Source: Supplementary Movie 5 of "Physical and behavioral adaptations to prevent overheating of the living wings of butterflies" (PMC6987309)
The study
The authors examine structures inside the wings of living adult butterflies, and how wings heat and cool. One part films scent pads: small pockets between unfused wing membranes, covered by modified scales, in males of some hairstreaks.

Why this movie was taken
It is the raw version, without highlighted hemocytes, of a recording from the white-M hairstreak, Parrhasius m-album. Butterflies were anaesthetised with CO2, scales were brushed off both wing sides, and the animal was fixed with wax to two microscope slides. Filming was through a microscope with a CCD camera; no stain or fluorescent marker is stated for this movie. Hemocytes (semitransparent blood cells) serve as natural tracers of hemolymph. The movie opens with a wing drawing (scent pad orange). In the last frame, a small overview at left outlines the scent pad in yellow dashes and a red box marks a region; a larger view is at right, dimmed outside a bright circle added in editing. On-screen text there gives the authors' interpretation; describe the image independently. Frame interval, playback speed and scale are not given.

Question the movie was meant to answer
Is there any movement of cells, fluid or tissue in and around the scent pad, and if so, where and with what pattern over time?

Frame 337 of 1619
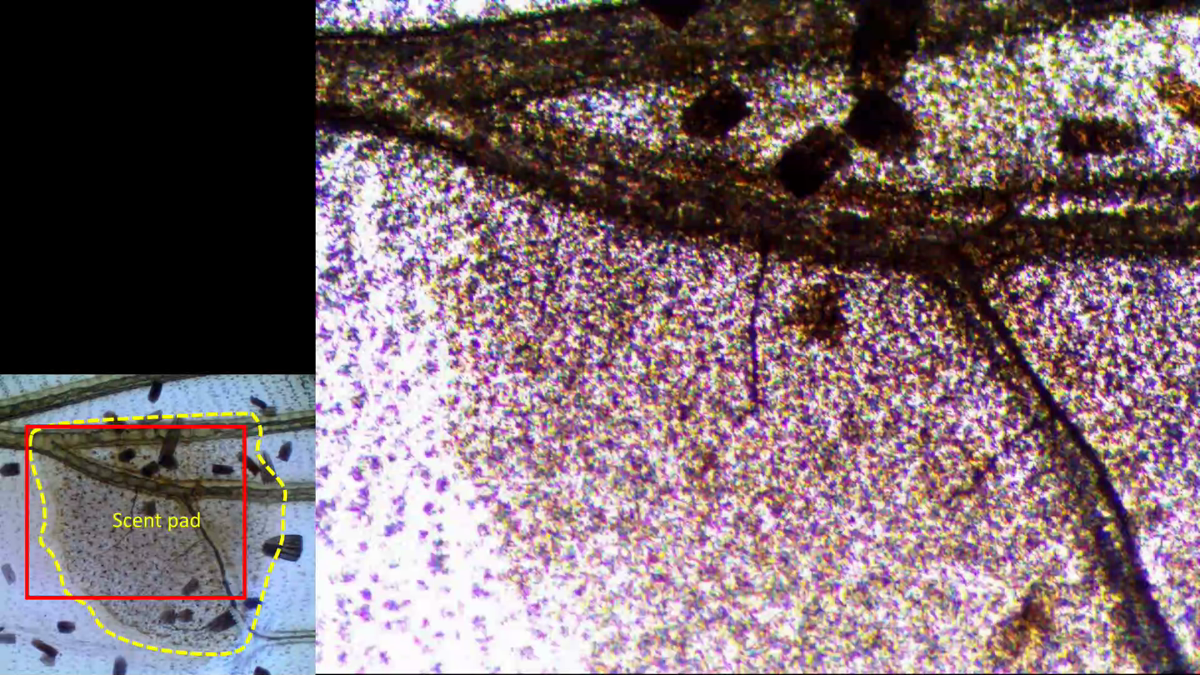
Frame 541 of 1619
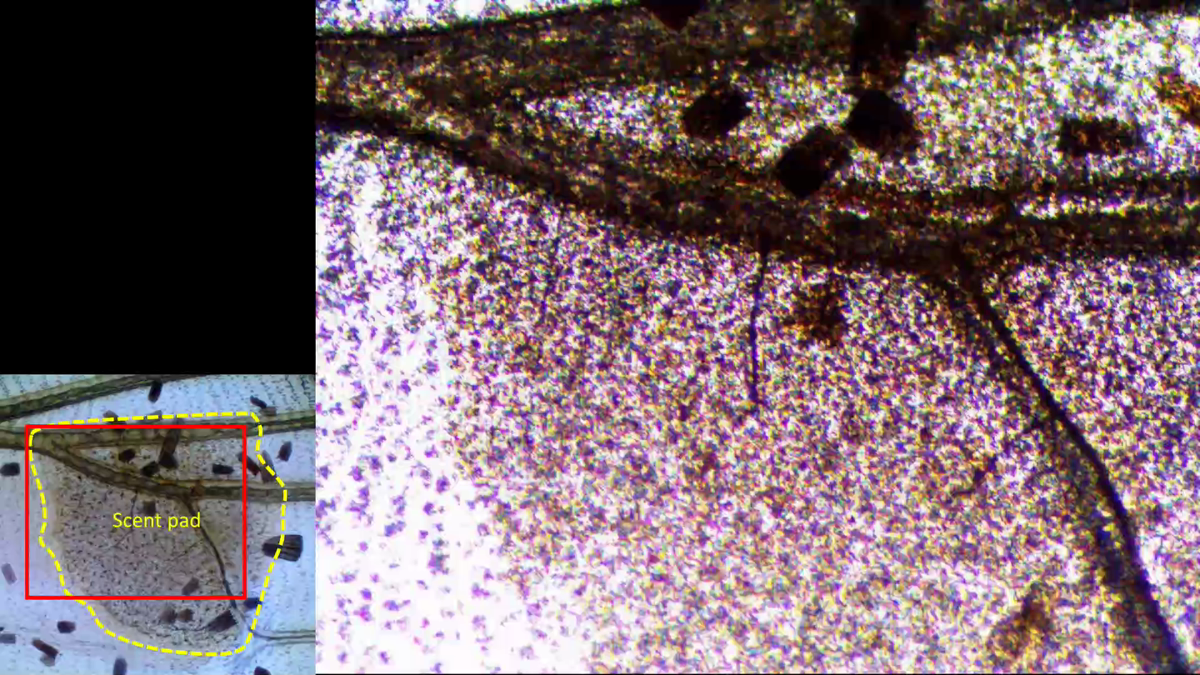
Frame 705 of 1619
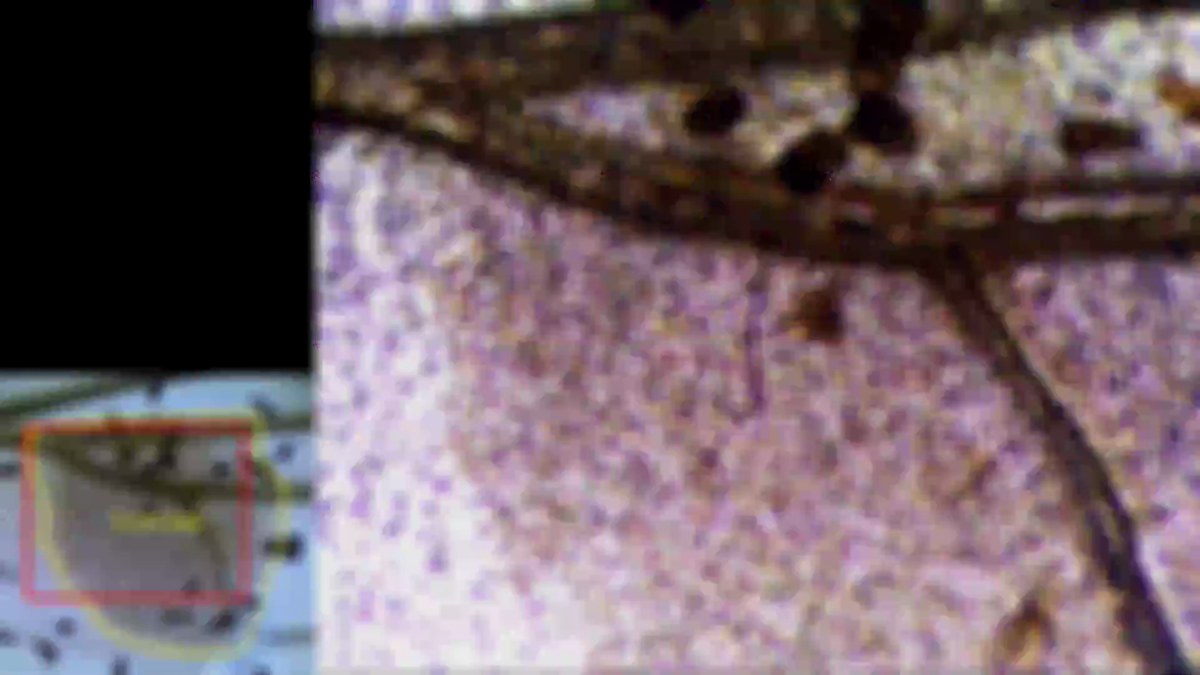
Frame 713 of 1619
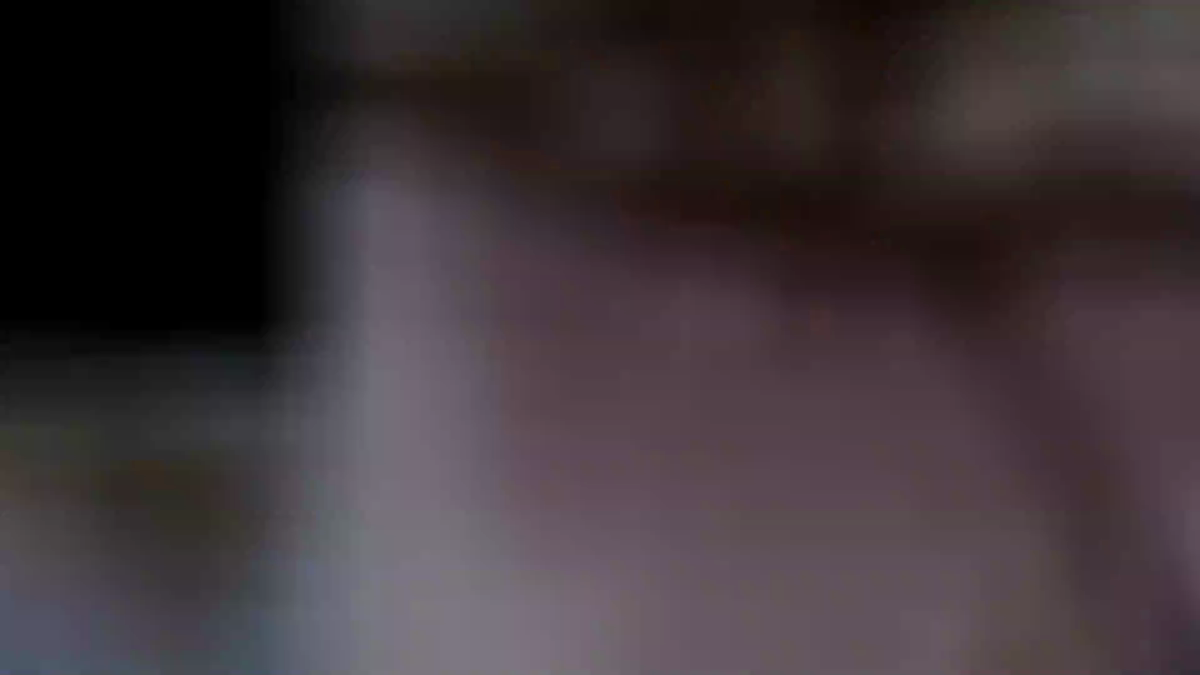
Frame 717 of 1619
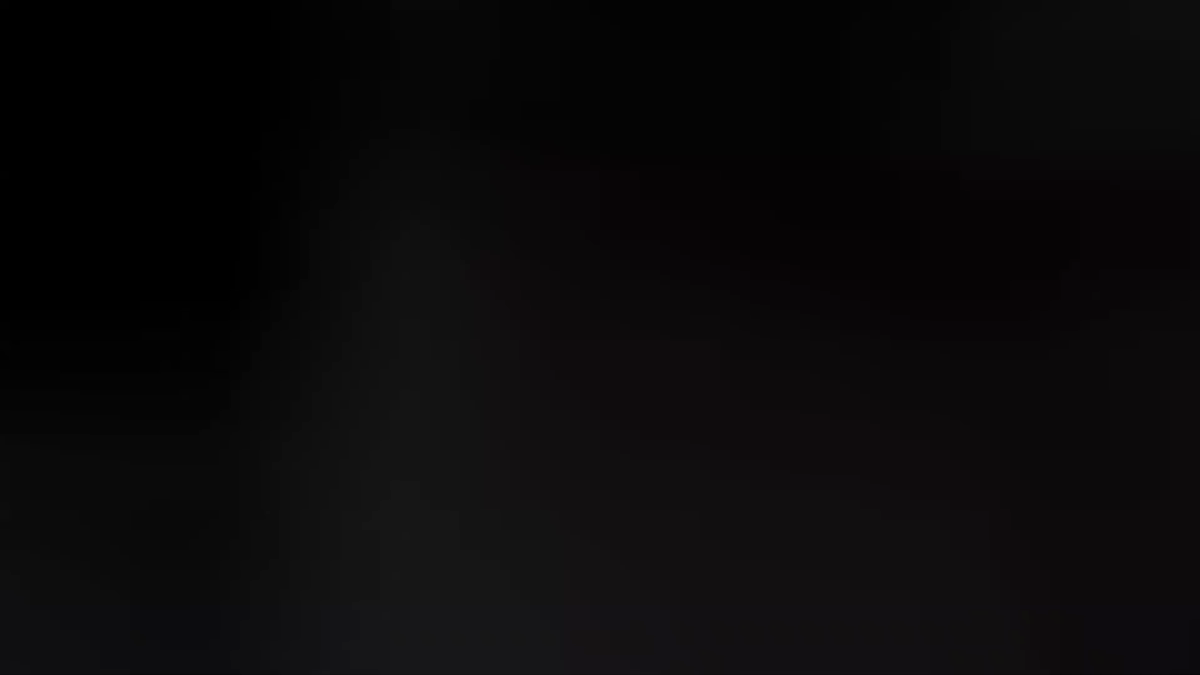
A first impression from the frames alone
Sustained one-way hemolymph flow through the pad, without tidal reversal. Notes from the frames: hemocytes keep moving outward and rearward in both views, with no reversal of the stream, and none travel in the clear membrane beside the pad. Established knowledge: in Lepidoptera wing hemolymph can oscillate with heartbeat reversal and tracheal volume change. Inference: the pad may be partly uncoupled from that tidal flow by its own outlet pump. The clips may be shorter than one reversal cycle, and the frame interval is unknown.

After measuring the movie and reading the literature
One-way blood flow through butterfly scent pads
Most tracked blood cells in the scent pad of a male hairstreak butterfly (70 of 85 in the raw movie) drift toward a small beating pump at the pad's corner, as the paper already reports, but the clips are too short to show whether the flow ever reverses.

The deciding test for the reader's interpretation cannot be run: no movie shows the pad, an ordinary vein of the same wing and the dorsal heart together through a reversal. What can be checked is the movement.

Hemocytes in the scent pad of this male Parrhasius m-album drift one way. In the raw movie, 45 of 58 tracked cells in the first view and 25 of 27 in the second went outward and rearward; scrambling frame order almost abolished tracks. Fifteen of 85 ran the other way, and the tracker misses faint cells in the pad's texture. The authors' own dots for the same footage gave 99 of 101 and 109 of 117 forward, with no backward window, and a spliced-in reversal was seen at once. They are not an independent recording. No cell was tracked in the clear membrane, where the method found 47 of 48 synthetic cells.

At the outlet corner an organ beats 25 times, every 22.9 frames, distinct from the 13-frame compression refresh. Mean drift is forward at every beat phase. A swing big enough to reverse the drift each beat would have been seen; a small pulse would not. So the organ's causal role remains inferred.

In a second species, Satyrium caryaevorus, the raw movie gave 29 of 29 tracks forward. The highlighted one gave 187 of 238, and 470 of 702 in its speeded part; the many backward links there may be linking errors, which I did not prove. Mean drift stayed forward while flow stopped and restarted.

The interpretation does not follow. The reader supposed that the pad is shielded by its own pump from a tidal flow. No tidal flow is shown in this wing. The authors report a one-way loop in the forewing veins of males of both hairstreaks, drawn for S. caryaevorus only, with the pad on its path. Tidal flow was shown in Vanessa cardui. The pad may simply share its wing's direction. Each clip would last about 20 s if played in real time (assumed), against reversals every few minutes in V. cardui, so slow reversal in P. m-album is not excluded.

The paper already calls pad flow 'rhythmical and unidirectional', contrasts it with tidal flow and credits a wing heart; its supplement proposes the pressure gradient. A grasshopper study restates the contrast. Nothing of the observation is left as new, so I score it low.

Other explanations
(a) Sampling too short for a slower reversal. For: V. cardui veins reverse once every few minutes; pad flow switches speed about once a minute; each clip would last about 19-23 s at 24-30 frames per second in real time (assumed). Against: S. caryaevorus flow stops and restarts with mean drift forward, though in that movie 232/702 linked tracks ran backward. Chance that a longer film of P. m-album would show reversal: about 0.1.
(b) Whole-forewing one-way circuit, the pad being one limb, not uncoupled. For: Supplementary Note and Supplementary Fig. 5c, the authors' statement; I did not measure the wider wing. About 0.8.
(c) Compression or tracking artefact. Against: shuffle, time reversal, splice and synthetic-cell controls and 29/29 in an independent raw movie. Below 0.03.
(d) CO2 or mounting suppressing tidal flow. Not testable here; V. cardui prepared the same way still shows tidal flow. About 0.1.

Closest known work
PMC6987309 (source; opened at passages, with figures): nearest known result; same animal, same footage, same contrast with tidal flow. Nothing of the observation is left as new; my counts only quantify it.
PMC10036482 (grasshopper wings, 2023; opened at passages): restates circuitous flow in S. caryaevorus and P. m-album versus tidal in V. cardui, citing the source; own data on grasshoppers.
PMC8444497 (Murray's law in Lepidoptera; opened at passages): tidal flow in Lepidoptera wing veins; cites Wasserthal on heartbeat reversal; no scent pads in the passages returned.
PMC8113907 (Eumaeini phylogeny; opened at passages): repeats the pad's channels and wing heart from the source; no flow data seen.

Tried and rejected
First tracking threshold gave no tracks; lowered. Windowed cross-correlation too noisy, splice control unclear; not used. A check returned no output; its tests were rerun in checks. Beat-locked pulse in pad cells: 0.14 +/- 0.07 px, marginal, and the test does not recover 0.25 px, so my earlier 'no pulse' is withdrawn. A lower-left vein pulses in step with the wing heart; may be tissue pull, not pursued.

